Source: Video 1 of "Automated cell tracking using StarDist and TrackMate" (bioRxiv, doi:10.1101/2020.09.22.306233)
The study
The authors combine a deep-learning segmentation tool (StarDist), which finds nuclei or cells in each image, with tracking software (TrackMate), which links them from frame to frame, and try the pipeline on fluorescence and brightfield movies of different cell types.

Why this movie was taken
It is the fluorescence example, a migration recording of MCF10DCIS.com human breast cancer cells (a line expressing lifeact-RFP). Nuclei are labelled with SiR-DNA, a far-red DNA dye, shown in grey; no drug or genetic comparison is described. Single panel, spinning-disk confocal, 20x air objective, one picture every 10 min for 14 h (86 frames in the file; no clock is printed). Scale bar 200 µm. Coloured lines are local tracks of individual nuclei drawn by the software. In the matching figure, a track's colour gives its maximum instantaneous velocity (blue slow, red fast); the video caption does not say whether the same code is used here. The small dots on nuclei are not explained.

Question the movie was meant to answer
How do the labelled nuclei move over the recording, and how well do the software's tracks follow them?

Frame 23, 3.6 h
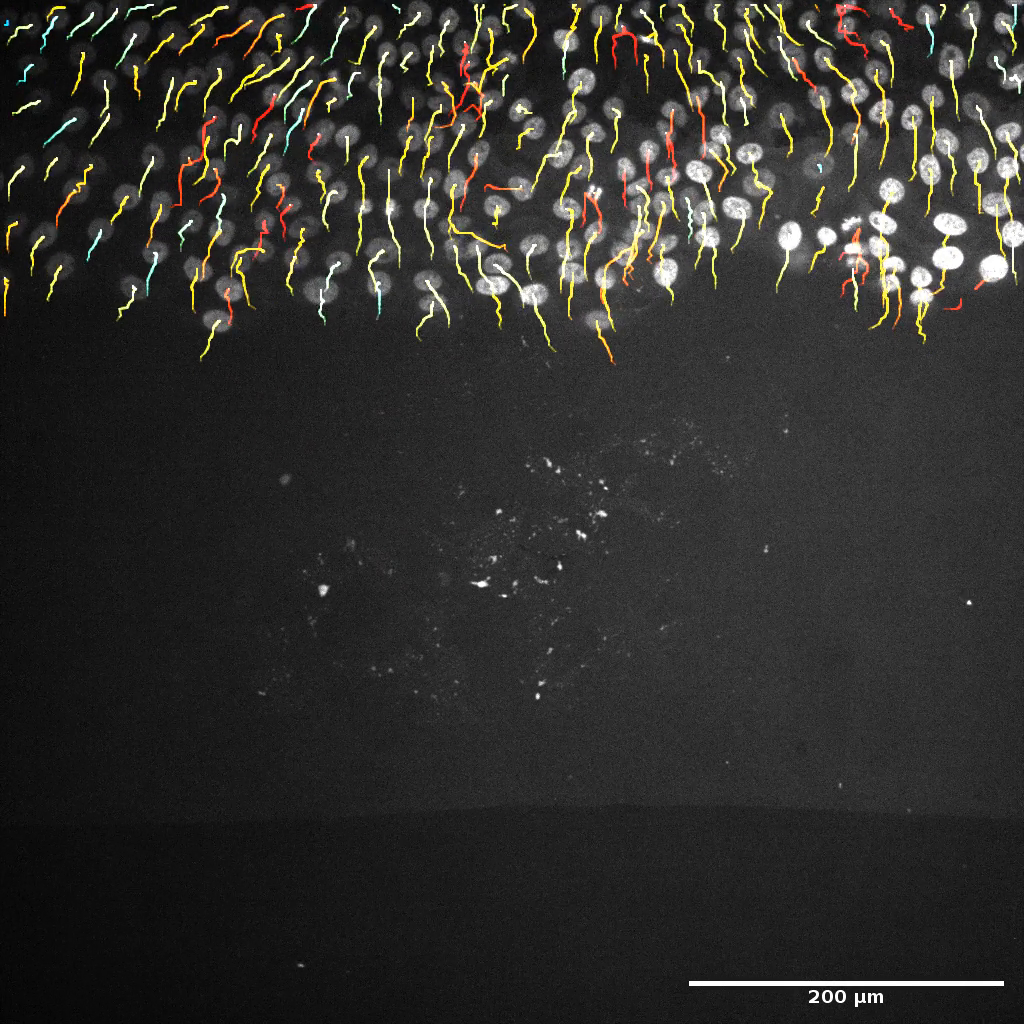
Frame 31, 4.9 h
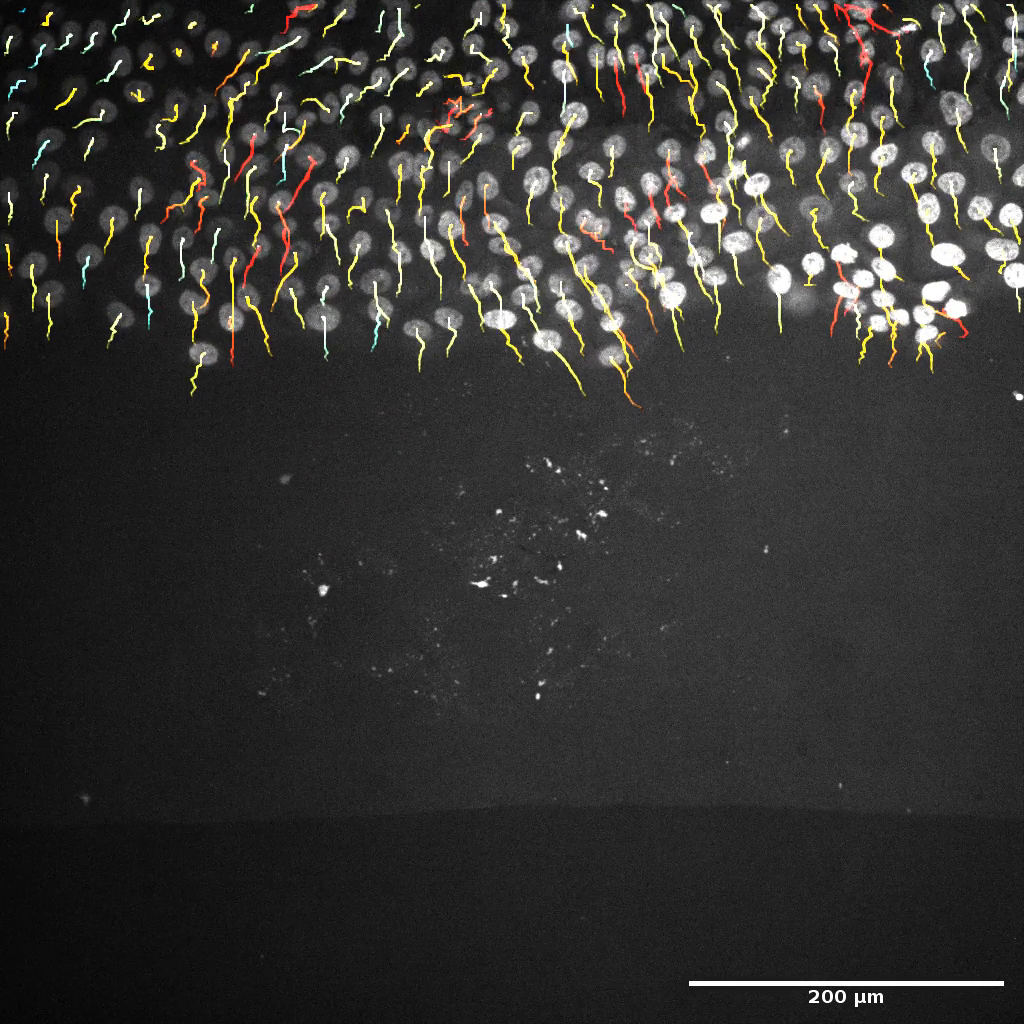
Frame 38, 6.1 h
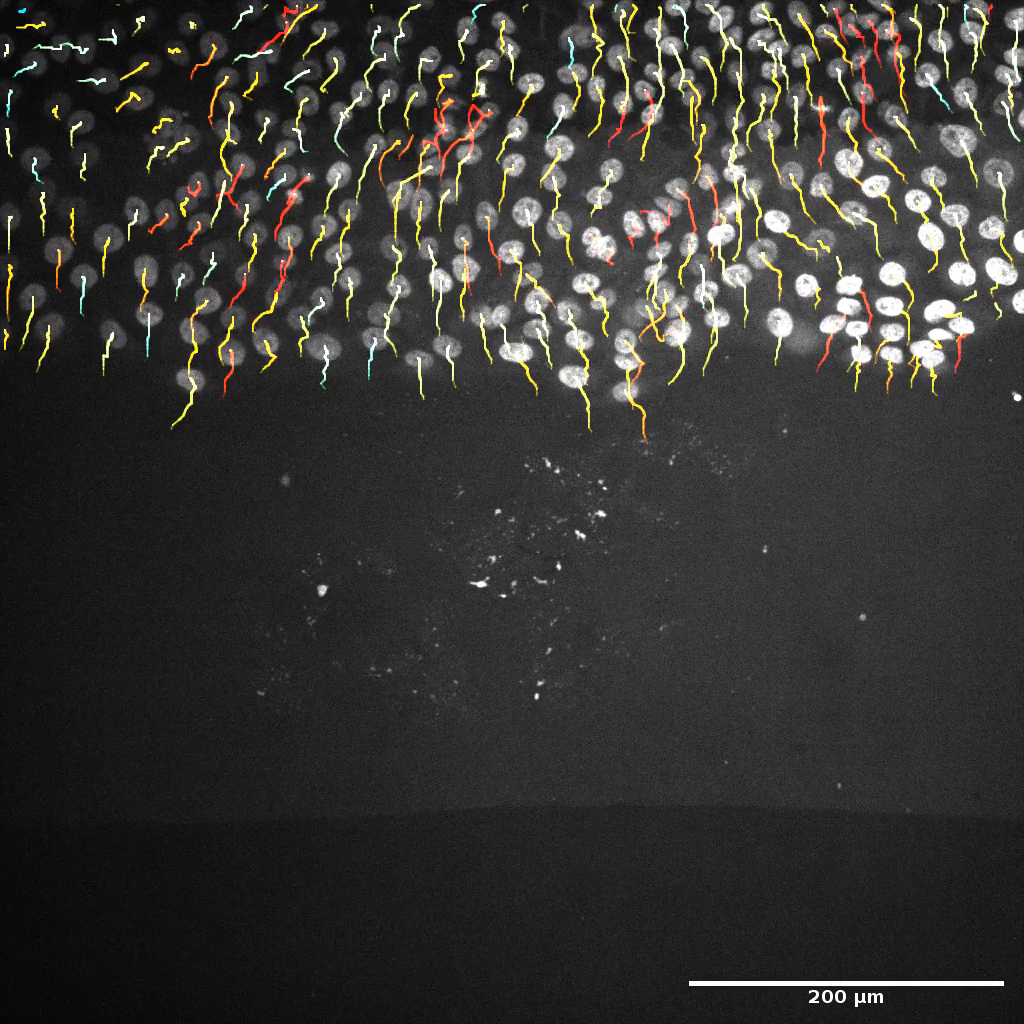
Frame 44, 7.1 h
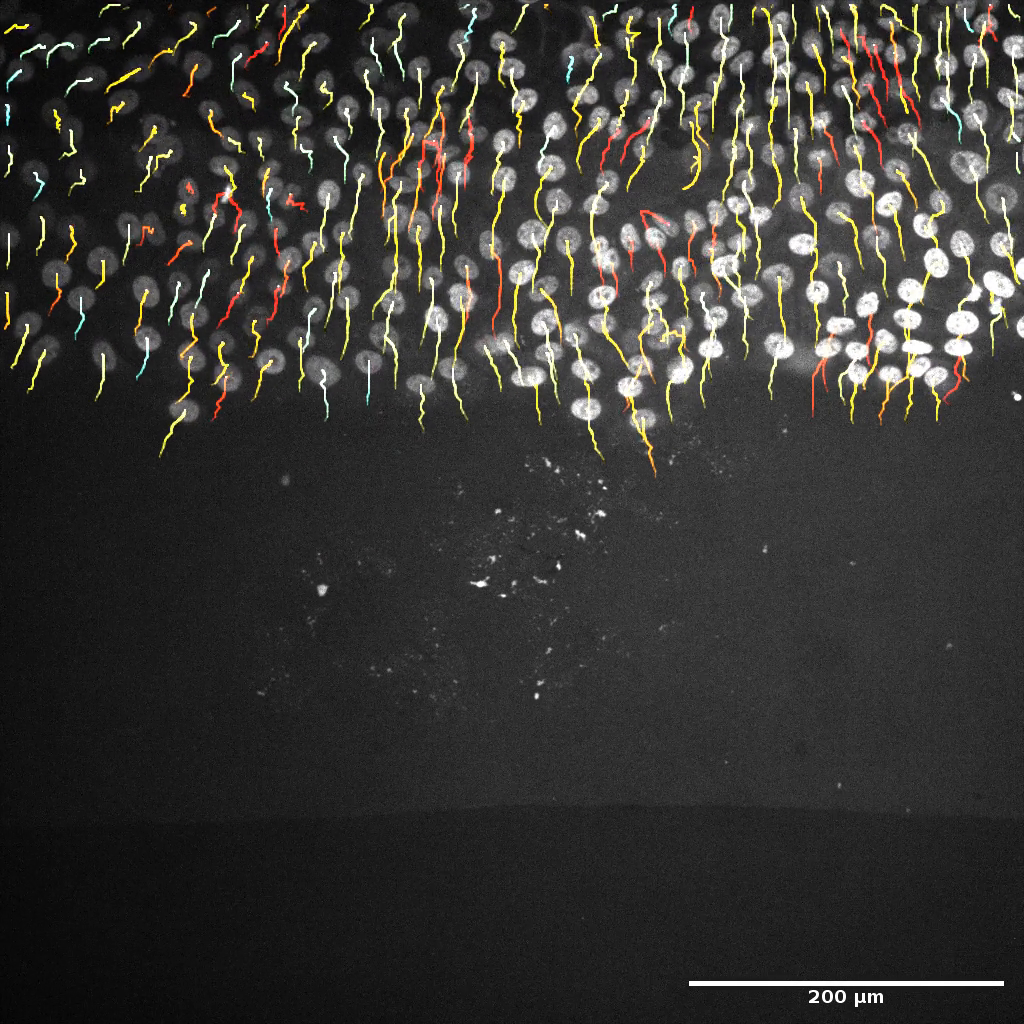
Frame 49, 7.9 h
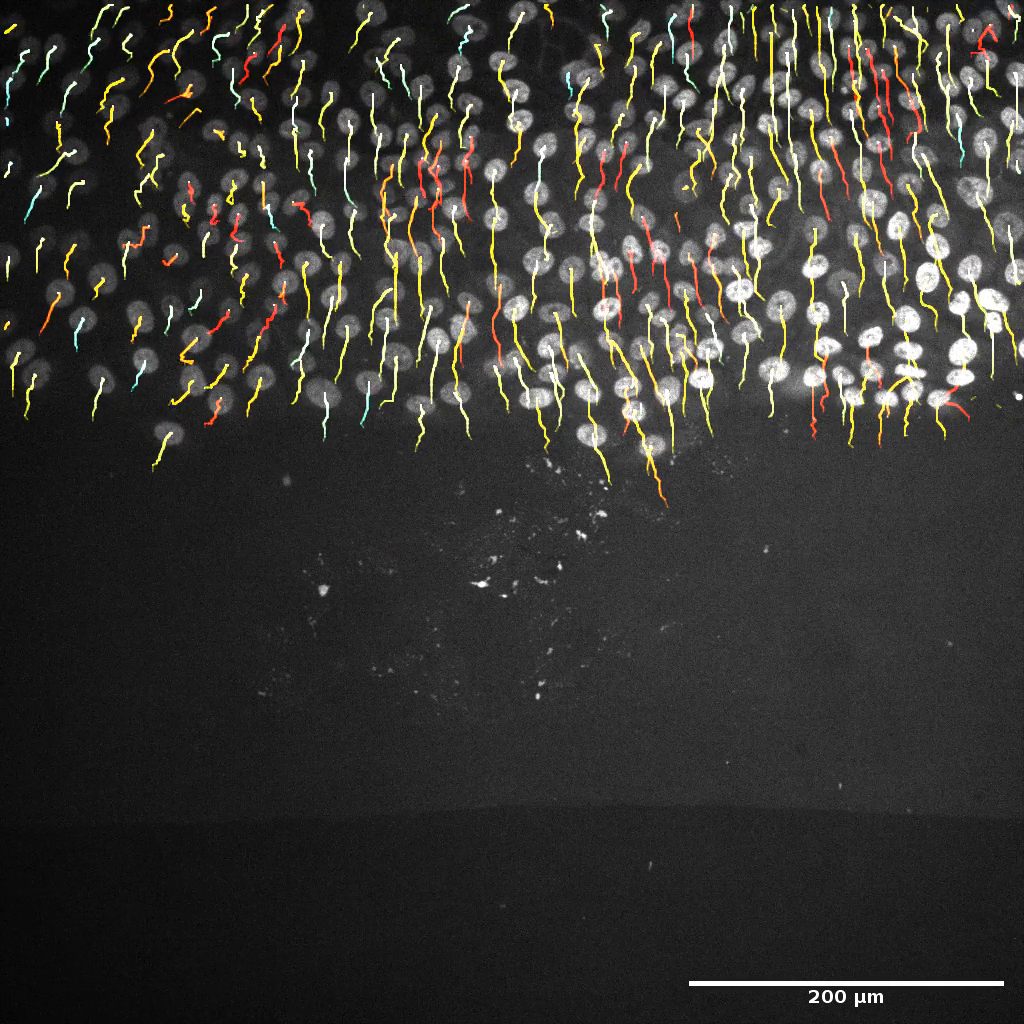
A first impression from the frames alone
Slow and fast phases alternate on the far side, possibly as a velocity wave travelling toward the front. Frames: far-side rear tracks are long, oblique and parallel at about 2.8-3.6 h, and short and curled at about 4.9-7.1 h. By about 8.7-10.7 h they are long and oblique again. Meanwhile the short, tangled zone is found progressively nearer the front, at mid-depth by 8.6-10.2 h. The far-side front also slows at about 9 h (notes). By eye the slow zone shifts forward more than the slow cells in it could travel, so it may be a propagating pattern rather than one group of cells. Known: spreading epithelial monolayers can show slow mechanical waves of velocity and strain. Inference: this could be such a wave, and it could explain why the far-side leader slowed before it divided. Cells entering from outside the field with a different history could produce the same pattern.

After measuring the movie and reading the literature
Slowdown hits rear cells first, then forward cells
On the dimmer left side of one spreading breast cancer cell sheet, many cells at the back slowed sharply at about 7 hours and recovered while different cells nearer the front slowed about three hours later, which looks more like two separate pauses than a travelling wave, though one movie cannot decide.

First, what could not be shown. There is one event in one movie, no second sheet to test, and no stress or signalling readout. The test that should separate a travelling wave from two separate pauses ended in a tie. Cause is untested.

What is seen: a breast cancer cell sheet advances for 14 hours. On its left 160 um, cells at the rear slow sharply near 7 h and recover by 9 h; cells further forward are slowest at 9.5-10.3 h. I tracked nuclei afresh, because the printed lines show motion about ten frames ahead. Block matching gave the same order.

Counts from cells chosen only by position: 12 of 15 rear cells were slower in the early window (6-7.5 h; p=0.08), while 14 of 20 forward cells were slower in the late window (9-10.5 h; p=0.02). Three rear and six forward cells went the other way, and five middle cells showed no real dip. Groups picked for slowness are starker, and share no cells. The slow zone is therefore not one group carried along.

Is it a wave? The delay grows with distance, 1.8 h over 64 um to 3.2 h over 140 um, with all bootstrap intervals positive, although an occasional shuffle matched the correlation. A line through the minima gives 45-50 um/h, several times cell speed. But the minima come in steps. The rear patch nearly vanishes at 8.5 h before a second appears further forward. Within each patch, timing slopes are about half that of a continuous wave, with intervals that still include it. Most tellingly, the late forward slowdown also occurs next door at x 250-450 px, in 13 of 16 cells, where no comparable rear stall came first. I favour two separate slow episodes (about 65%, inference) over a travelling pulse (about 17%).

Drift, overlay and focus do not explain it, and excluding candidate divisions leaves the delay. The rear patch touches the image corner, so unseen tissue may have started it.

The paper uses this movie to demonstrate tracking; neither its figures nor its text plots or mentions slow phases. The nearest paper opened reports velocity waves running backward from the front, and remarks that forward waves appear in simulations but not in experiments. What remains new is one rear-first, front-later sequence; calling it a forward wave would need repeat fields with more tissue behind the front.

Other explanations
1) Forward-travelling slow pulse, about 17%. For: positive lag in all 150 track resamples at each of four distances, in total speed and several overlapping strips. Against: stepwise minima, no middle dip, second slowdown also where no rear stall preceded it, model tie.

2) The same slow cells carried forward: rejected. 0 shared tracks; recovery of rear cells while forward cells slow. A single carried group fits worse at x<250 and x<300 (R2 0.19, 0.18 against 0.29, 0.31), though narrowly at x<200 (0.335 against 0.356-0.391).

3) Entering cells with another history: rejected as sole cause, since the forward group had been in view at normal speed for hours. It could trigger the rear stall, which touches the top-left corner; about 10% as trigger of the whole sequence.

4) Mitosis: unlikely; excluding points near candidate divisions keeps lags of 2.2-3.0 h. Divisions were inferred from track starts, not curated.

5) Artefact: drift rejected; overlay rejected by two methods; focus unlikely, as a sharpness-to-contrast index shows no dip at the rear stall (0.125-0.128 at 6-7 h) and only a small change at the forward one (0.107 to 0.100).

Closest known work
Nearest: PMC5990758 (opened, passages). Velocity waves in spreading monolayers, in kymographs. Same: cells alternately slow and speed up. Differs: waves start at the front and travel backward; it notes that some simulations predict forward waves while experiments show backward ones. Left as new here: only one rear-first, front-later sequence in one movie, whose continuity is not shown.

PMC4109844 (opened, passages): acceleration, stretching, directionality and coordination waves in DA3 mammary tumour and MDCK sheets, all backward from the wound edge.

PMC7235313 (opened, passages): model of a backward motility wave at onset.

PMC6324211 (opened, passages): vertex model with contractile waves; cites deformation waves at boundaries between two sheets (Rodriguez-Franco et al., not opened).

PMC7075903 (search abstract only, not opened): uncoordinated motility plus sheet elasticity gives velocity correlations over ten or more cells, a lead for separate slow patches.

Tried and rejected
Measurements against the wave reading:
1) Strips 200-400 px rightward: no clear rear-to-front lag at 64-89 um. A -4 h best lag in the 150-400 strip was computed with a static debris track included, later removed; in 200-400 a -3.8 h lag remained at 115 um.
2) Far right (650-1024 px): rear 21 of 27 and forward 22 of 25 are both slower early, so both depths change together.
3) Per-cell slowest time against starting depth: only Spearman 0.39, n=45.
4) Unselected per-cell test: rear p=0.08; middle no dip; forward p=0.02.
5) Density too noisy to show compression or stretching.
6) The later fast phase as a travelling crest: rear cohorts peak together at about 12 h, so it mostly rides with cells.
7) Travelling band against two patches: no winner.

Leader: a front track, possibly the leader, falls from 19.7 (7.2 h) to 10.8 (9.2 h), is back at 17.8 (9.8 h) and reverses around 10.5-11.5 h, near the leader's division. No causal link is shown.

